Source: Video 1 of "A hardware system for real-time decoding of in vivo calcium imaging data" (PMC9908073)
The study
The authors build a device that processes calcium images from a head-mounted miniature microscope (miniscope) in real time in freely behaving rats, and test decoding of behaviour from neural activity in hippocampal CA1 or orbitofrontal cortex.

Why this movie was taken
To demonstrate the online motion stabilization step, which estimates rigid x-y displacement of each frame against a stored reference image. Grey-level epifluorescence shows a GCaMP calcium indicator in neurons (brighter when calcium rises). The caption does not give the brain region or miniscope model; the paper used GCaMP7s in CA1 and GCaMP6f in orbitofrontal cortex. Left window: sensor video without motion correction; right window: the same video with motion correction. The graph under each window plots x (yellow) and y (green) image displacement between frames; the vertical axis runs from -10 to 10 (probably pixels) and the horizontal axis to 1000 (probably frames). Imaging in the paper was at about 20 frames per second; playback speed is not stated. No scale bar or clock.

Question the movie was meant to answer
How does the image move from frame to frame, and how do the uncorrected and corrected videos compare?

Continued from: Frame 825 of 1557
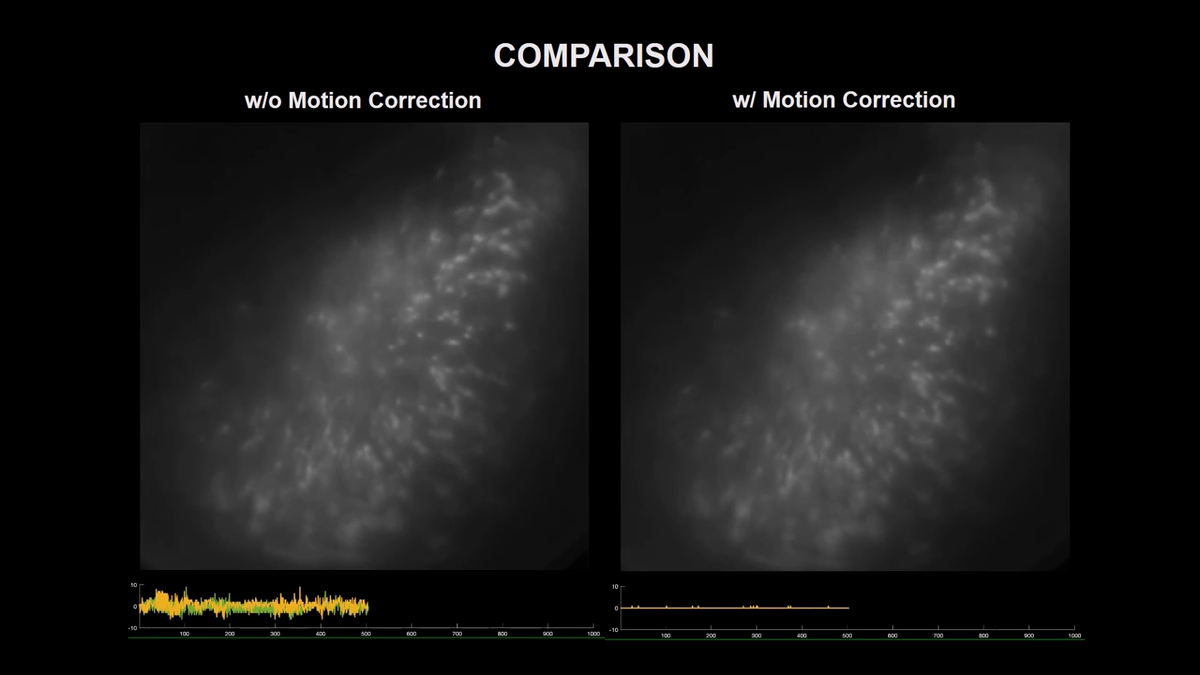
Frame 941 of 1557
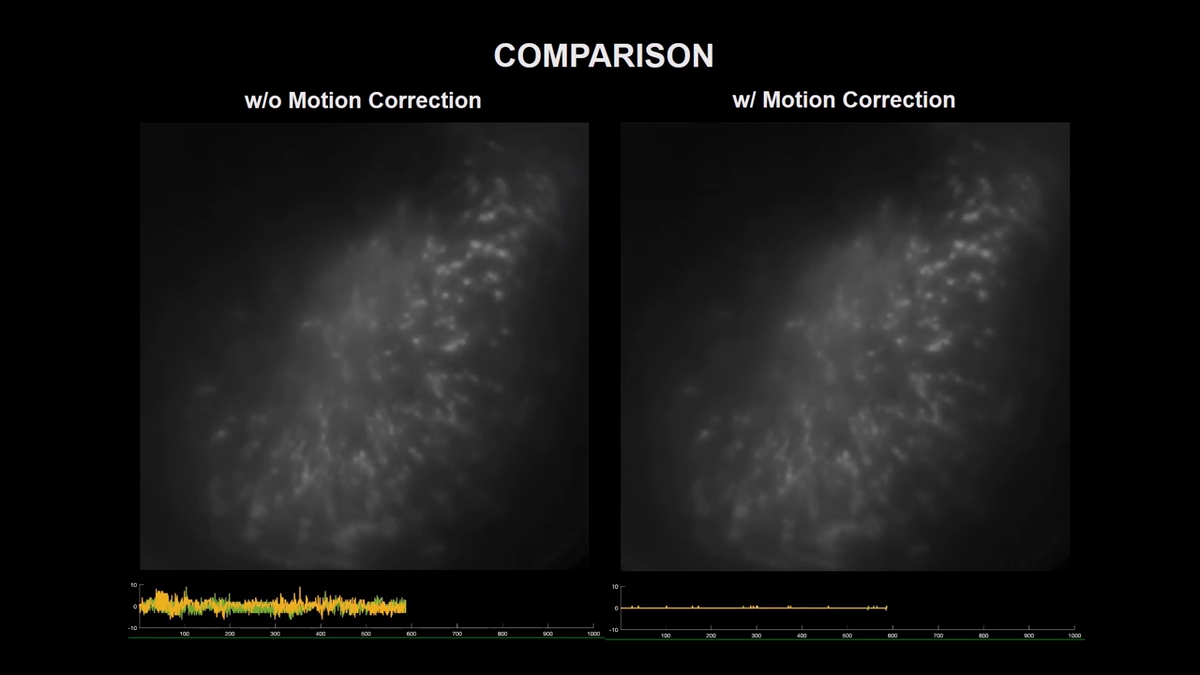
The tissue keeps moving sideways before many neurons gain signal again. The uncorrected cells stay offset toward the scattered end by about 1.5% of the window width for about 13 plotted points, then swing back and forth for about 20 more. Somata soften during these swings, and many in the uncorrected view smear into streaks, so motion within each exposure may add to any change of depth.

About 15 points later the band resharpens with stronger shared glow, and the scattered end gains about a third. A compact flank group beside the crowded patch more than doubles its contrast over about 11 points (roughly 0.5 seconds at one point per sensor frame) and holds it for some 40 points, dimming only slightly. This local rise fits renewed firing, with either continued spiking or slow clearance keeping it bright. The crowded patch then emerges as fewer, well-separated somata, in both windows.

The glow declines across the band while fine spots and thin streaks, perhaps processes or chains of somata, become clearer at the dense end. Calcium clearance from neuropil could lower the glow, but the gain in sharpness favours at least some refocusing.

The plot shows only a few units of jitter throughout, less than the cells visibly move. Several tiny blips appear in the corrected trace from about point 545, but isolated neurons stay nearly aligned.

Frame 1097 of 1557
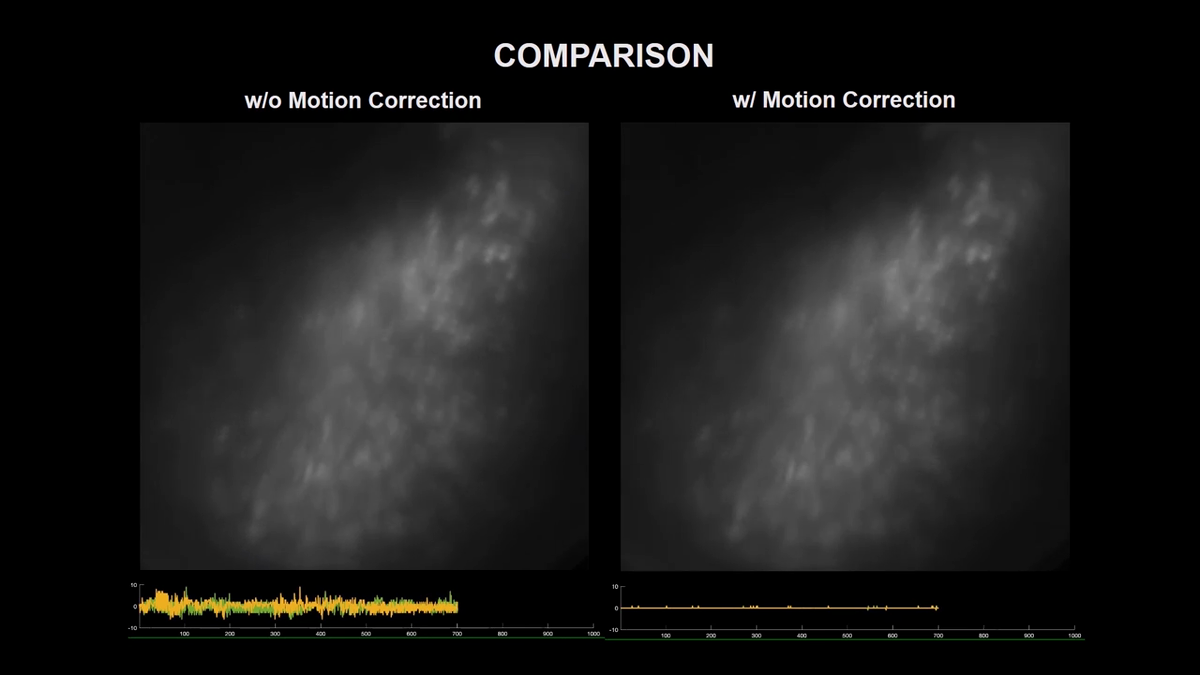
The scattered-end tissue flares briefly, then the labelled neurons lose signal, and finally the tissue probably moves to another depth or tilt. The flare lifts the scattered end by nearly a fifth within a few plotted points and is soon gone, while the dense end hardly changes. Over about 55 points (nearly 3 seconds at one point per sensor frame), bright flank somata and the surrounding glow dim. That pace fits GCaMP fading as calcium is cleared, although the later softening of fine spots suggests some defocus too. Small somata and thin streaks then partly resharpen, especially at the dense end, while the glow recovers.

In the last 20 or so points the glow strengthens sharply, most between the mid-band and the scattered end, while nearly all fine somata melt into broad patches. Synchronous neuropil activity could raise the glow and mask cells, but losing so many at once favours an axial shift. The uncorrected cells jump sideways by about 1% of the window width several times, once close to this switch, so a head movement is plausible. A few scattered-end cells brightened before this switch and remain visible, so firing may contribute there.

Corrected displacement stays near zero with tiny blips, yet both windows lose the same detail: lateral correction cannot restore focus.

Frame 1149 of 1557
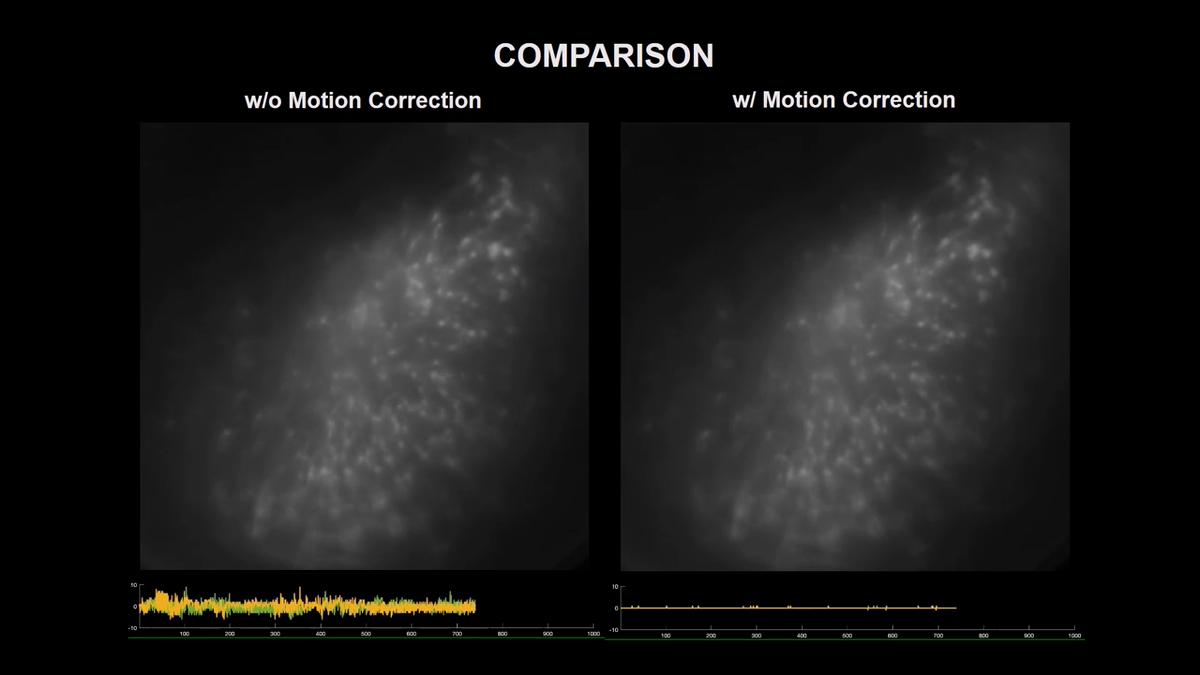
The labelled neurons reappear across the band, then brighten together for about a second. Many somata regain distinct outlines within about 6 plotted points (roughly 0.3 seconds at one point per sensor frame) while the total signal dips slightly, so recovered focus or encoding explains this first step better than a burst of firing. Then the signal rises by about a tenth within some 4 points, in the core and the dense end at least as much as at the scattered end, and falls back over about 15 points. A fast rise and slower fall across the band suit a shared calcium transient in cells and neuropil, although a small depth change could contribute. As this glow drains away, finer spots emerge through the mid-band and dense end, and scattered-end cells become compact bright points.

During the rise the corrected view softens while the uncorrected neurons are crisp for a few points before softening too. Tissue defocus should affect both copies together, so the last note leaned too heavily on an axial shift; encoding or display lag may explain much of that loss, though real defocus remains possible.

The uncorrected cells jump by about 1% of the window width a few times, but corrected displacement is flat, so no sideways slippage accounts for the recovery.

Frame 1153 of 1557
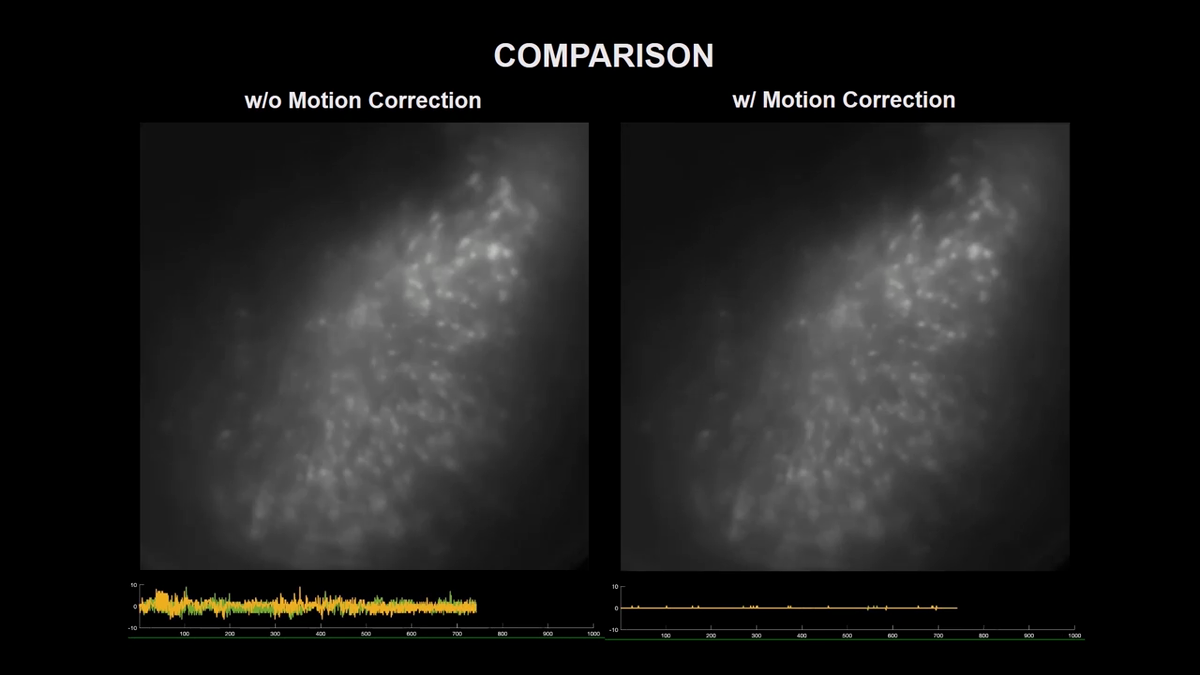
The tissue around the scattered-end neurons probably gains calcium signal together, in neuropil and out-of-focus cells. Within about two plotted points (roughly 0.1 second at one point per sensor frame), the diffuse glow rises sharply between the mid-band and scattered end, and more weakly toward the dense end. GCaMP can begin to rise this fast when many inputs or cells fire together. The background among the scattered-end somata was darker than parts of the mid-band and is now among the brightest, so a uniform increase in illumination does not fit well.

Mostly the same somata sit on this raised background, so their added brightness need not mean that each is firing. They remain recognisable with only slight softening, which argues against a large focus shift, although a small tilt remains possible. A similar regional glow preceded the recent loss of detail, making recurrent shared activity more plausible there too. The rise is weaker in the corrected view, consistent with the suspected display lag, and its trace stays flat, so sideways slippage does not explain it.

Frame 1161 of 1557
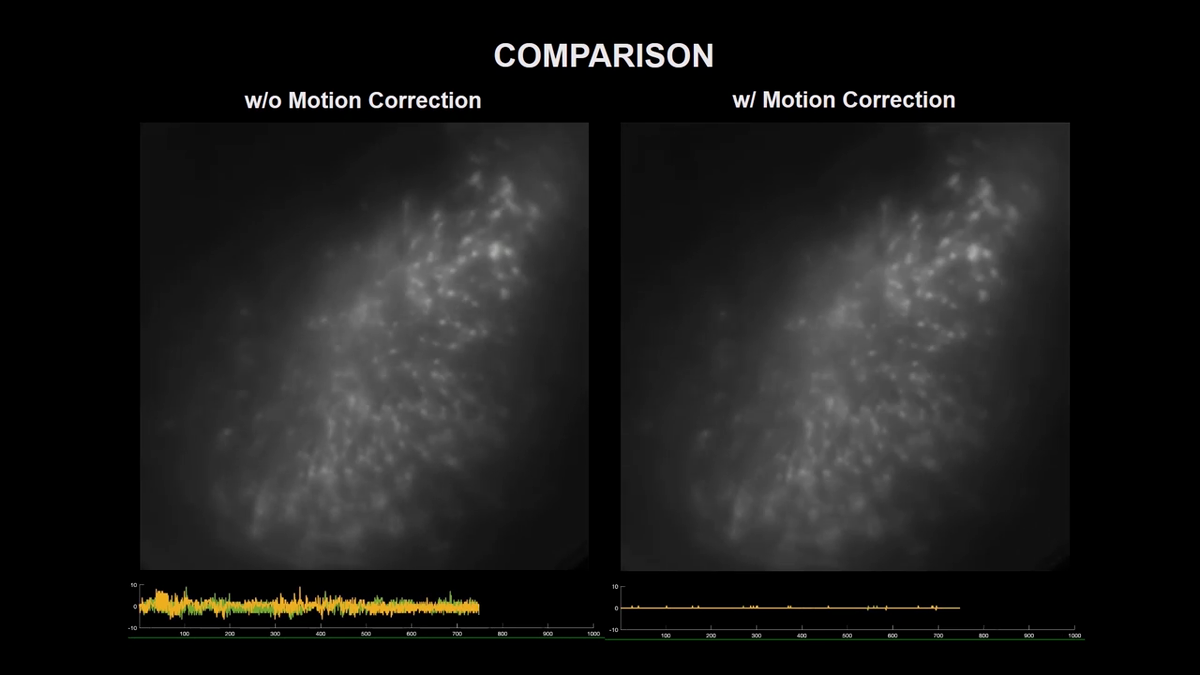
The diffuse signal collapses almost as fast as it rose, while the labelled neurons underneath stay in place. In the uncorrected view, the glow between the mid-band and scattered end drops within about two plotted points (roughly 0.1 second at one point per sensor frame), then eases further over the next few. The same somata stand out against a darker background, so their contrast improves without evidence of new firing. A thin streak on the mid-band flank, perhaps a process, also becomes visible.

This pace is difficult for GCaMP7s, which generally clears more slowly, and demanding even for GCaMP6f. My last note therefore favoured shared neuropil calcium too strongly: a transient tilt, focus change or uneven illumination now fits at least as well, though a short neuropil burst remains possible.

The corrected view brightens first and then dims, repeating the sequence a few frames later, which supports the suspected display lag. Its trace stays flat, and uncorrected jitter remains small, so sideways slippage does not explain the pulse.

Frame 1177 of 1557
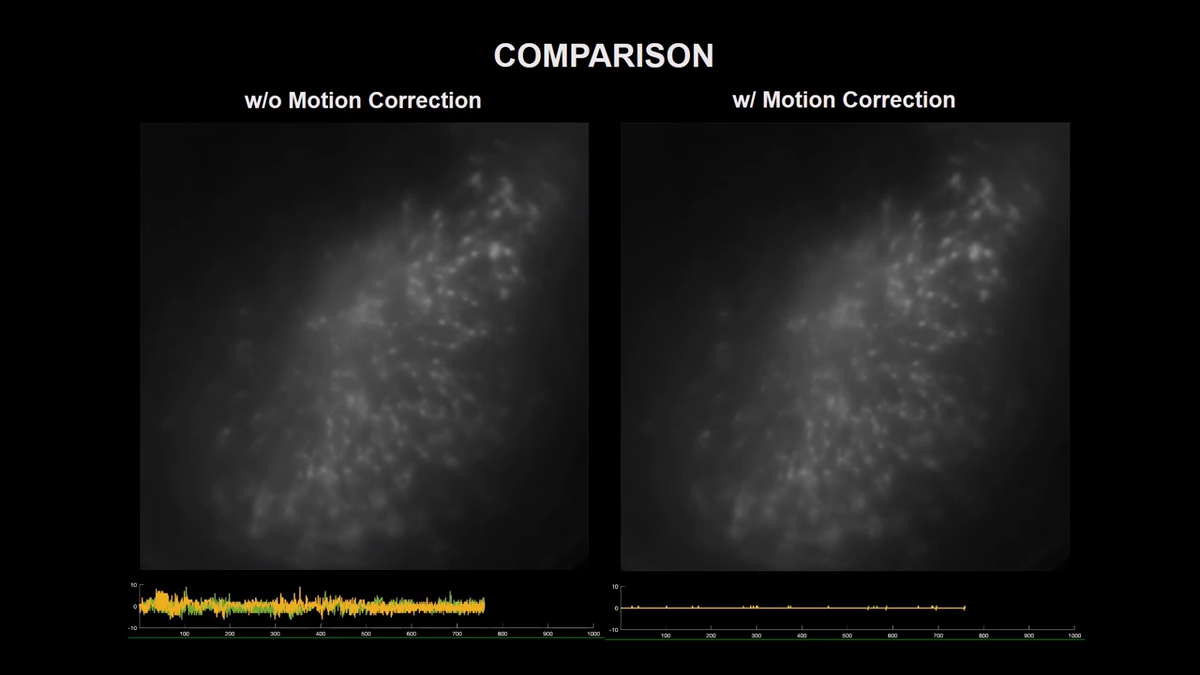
The labelled neurons keep the same pattern while their signal falls in two phases. In the first two or so plotted points (roughly 0.1 seconds at one point per sensor frame) the whole field loses nearly a tenth, which completes the collapse in the last note and is again quick for GCaMP. Over the following 9 or so points the decline is gentler, probably because GCaMP is fading in cells that have stopped firing or slowed; by the end the scattered end has lost about a fifth and the dense end a little over a tenth. Even dim somata and the thin flank streak keep their outlines, so a large focus shift is unlikely. However, cells and glow dim together, so a slight change in illumination or tilt could contribute. No soma brightens on its own, so there is no clear sign of new firing.

The corrected view again dims slightly later, in keeping with the display lag. Its trace shows only a tiny blip near point 758, and its cells hold their positions, so sideways slippage does not explain the fading.

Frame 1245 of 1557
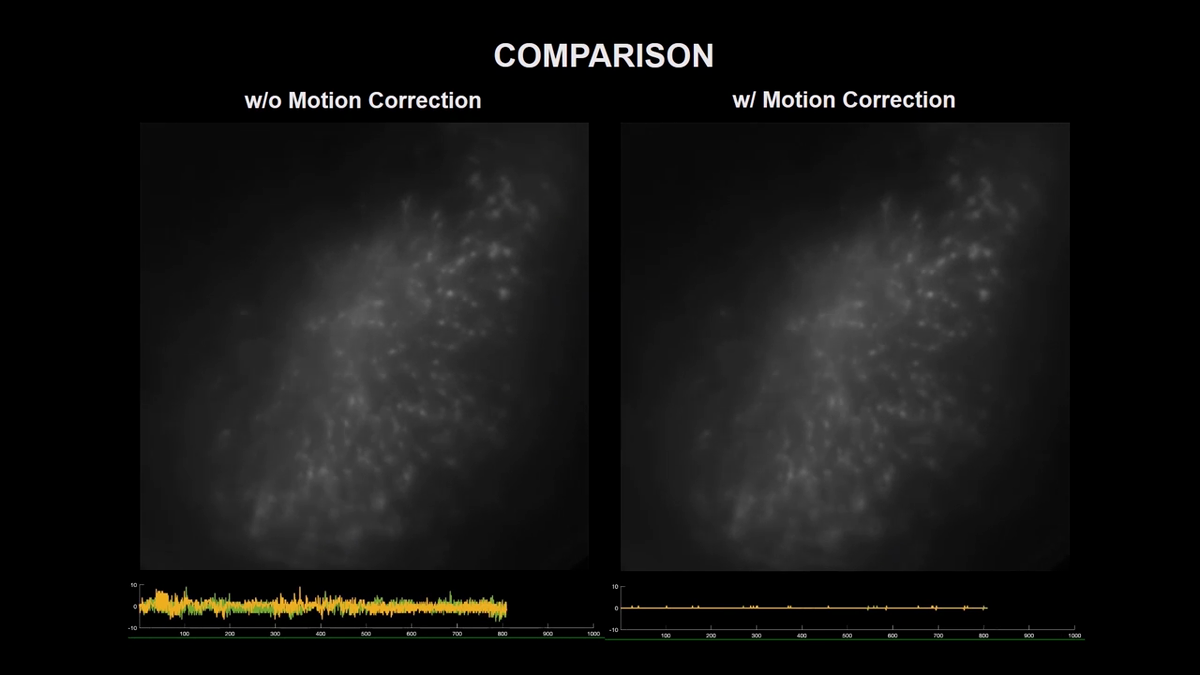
The labelled neurons continue to lose signal, probably because calcium is being cleared, while a few cells may start firing. Over about 50 plotted points (roughly 2.5 seconds at one point per sensor frame), the formerly bright somata and the glow at the scattered end fade by about a fifth, and many dense-end cells dim. This extends the slow decline in the last note, and its pace suits GCaMP decay.

The decline is interrupted near the end: over a few points the core of the mid-band and the dense end gain nearly a tenth, hold briefly, and fall back within about 10 more, while the scattered end stays flat. One soma between the mid-band and scattered end becomes brighter and more compact at this time, and a short row of flank cells nearer the dense end stands out more clearly. Such selective gains fit new calcium entry, although lower background and a slight tilt could also sharpen these cells.

The uncorrected cells jump once by more than 1% of the window width as this rise begins, and plotted y displacement reaches about −6 near points 780–800, probably a head movement; depth may have changed with it. Corrected displacement stays near zero with tiny blips, and both windows show the same fading, so lateral slippage does not explain it.

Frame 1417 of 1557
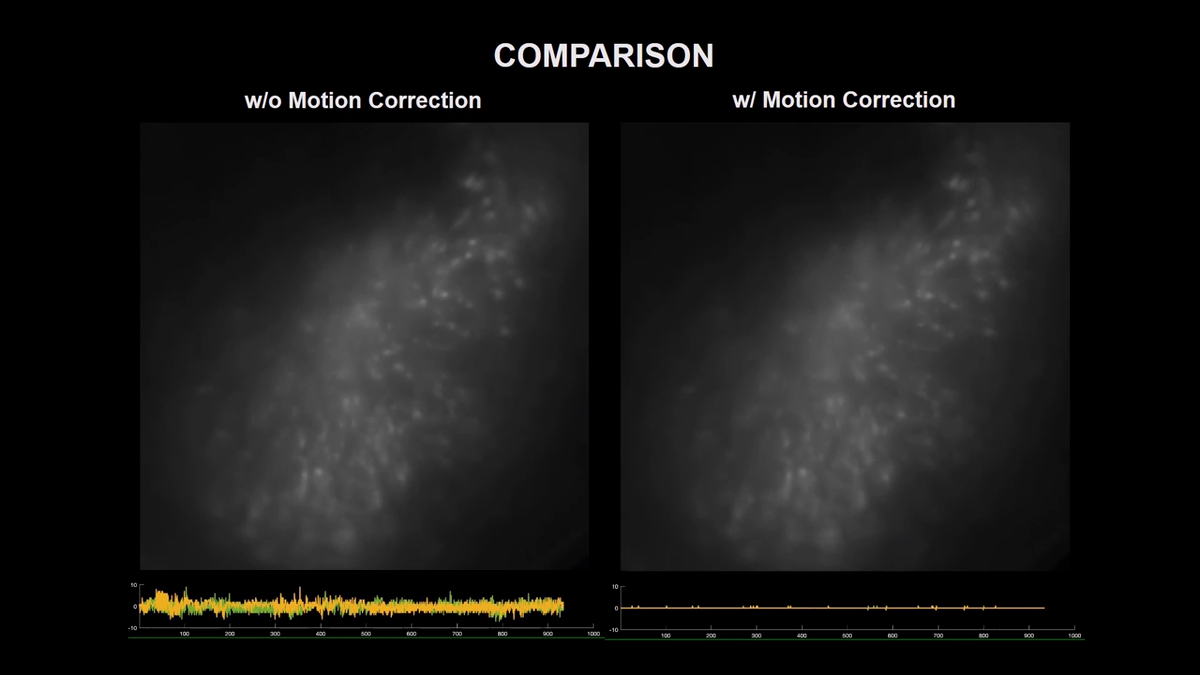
Neurons probably exchange activity in two stages, with a focus shift likely contributing to the second. Over about 125 plotted points (roughly 6 seconds at one point per sensor frame), one soma at the dense end first brightens well above its neighbours and stays bright for several seconds before easing. This local rise and slow decline fit firing followed by calcium clearance. Meanwhile, the short row of flank cells from the last note softens and fades. Its decay allows a calcium transient, but many nearby cells lose sharpness too.

Later, glow spreads and fine somata blur across the band. Over the next 20 or so points, scattered-end cells resharpen in a different pattern: a small group near the tip and several somata toward the mid-band brighten, while formerly prominent outer-flank cells remain dim. Much of the dense end stays soft. Firing could add to this gain, but the uneven sharpness favours tilt or a depth change.

Uncorrected jitter is a few units, smaller than the recent −6 dip; corrected displacement stays near zero with one tiny blip near point 825. Both windows show the new pattern, so lateral slippage does not explain it.

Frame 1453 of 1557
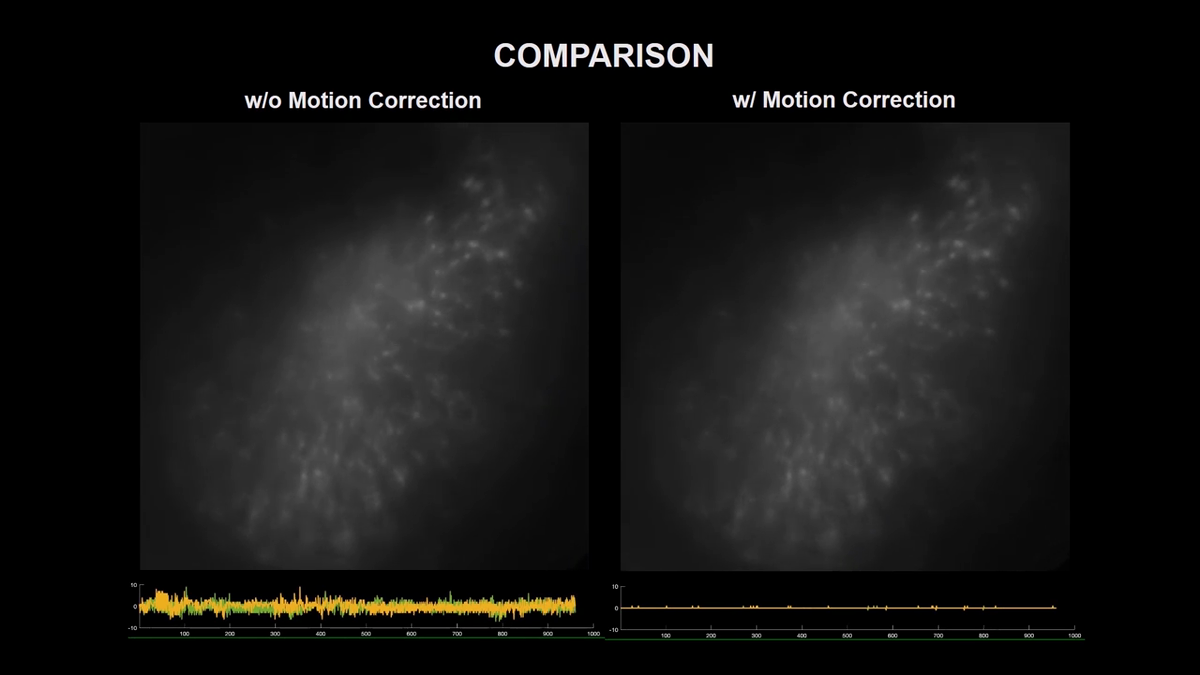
Some scattered-end neurons probably gain calcium while others fade. Over about 27 plotted points (roughly 1.3 seconds at one point per sensor frame), a compact patch on the mid-band side brightens and persists, and a soma on the inner edge nearer the tip also becomes distinct. The small group near the tip that had brightened in the last note dims, and cells at the dense end ease down slightly. Gains and losses among nearby cells fit firing in some and GCaMP fading in others, though the new brightness has not yet been seen to decay and a slight tilt could contribute.

Partway through, somata across the uncorrected view soften and recover within a few plotted points, while the corrected cells stay clearer. Encoding or display lag therefore explains this blur better than defocus, and the last note's blur and resharpening is weaker evidence of a depth change.

Uncorrected jitter is a few units and corrected displacement stays near zero, so sideways slippage does not explain the new pattern.

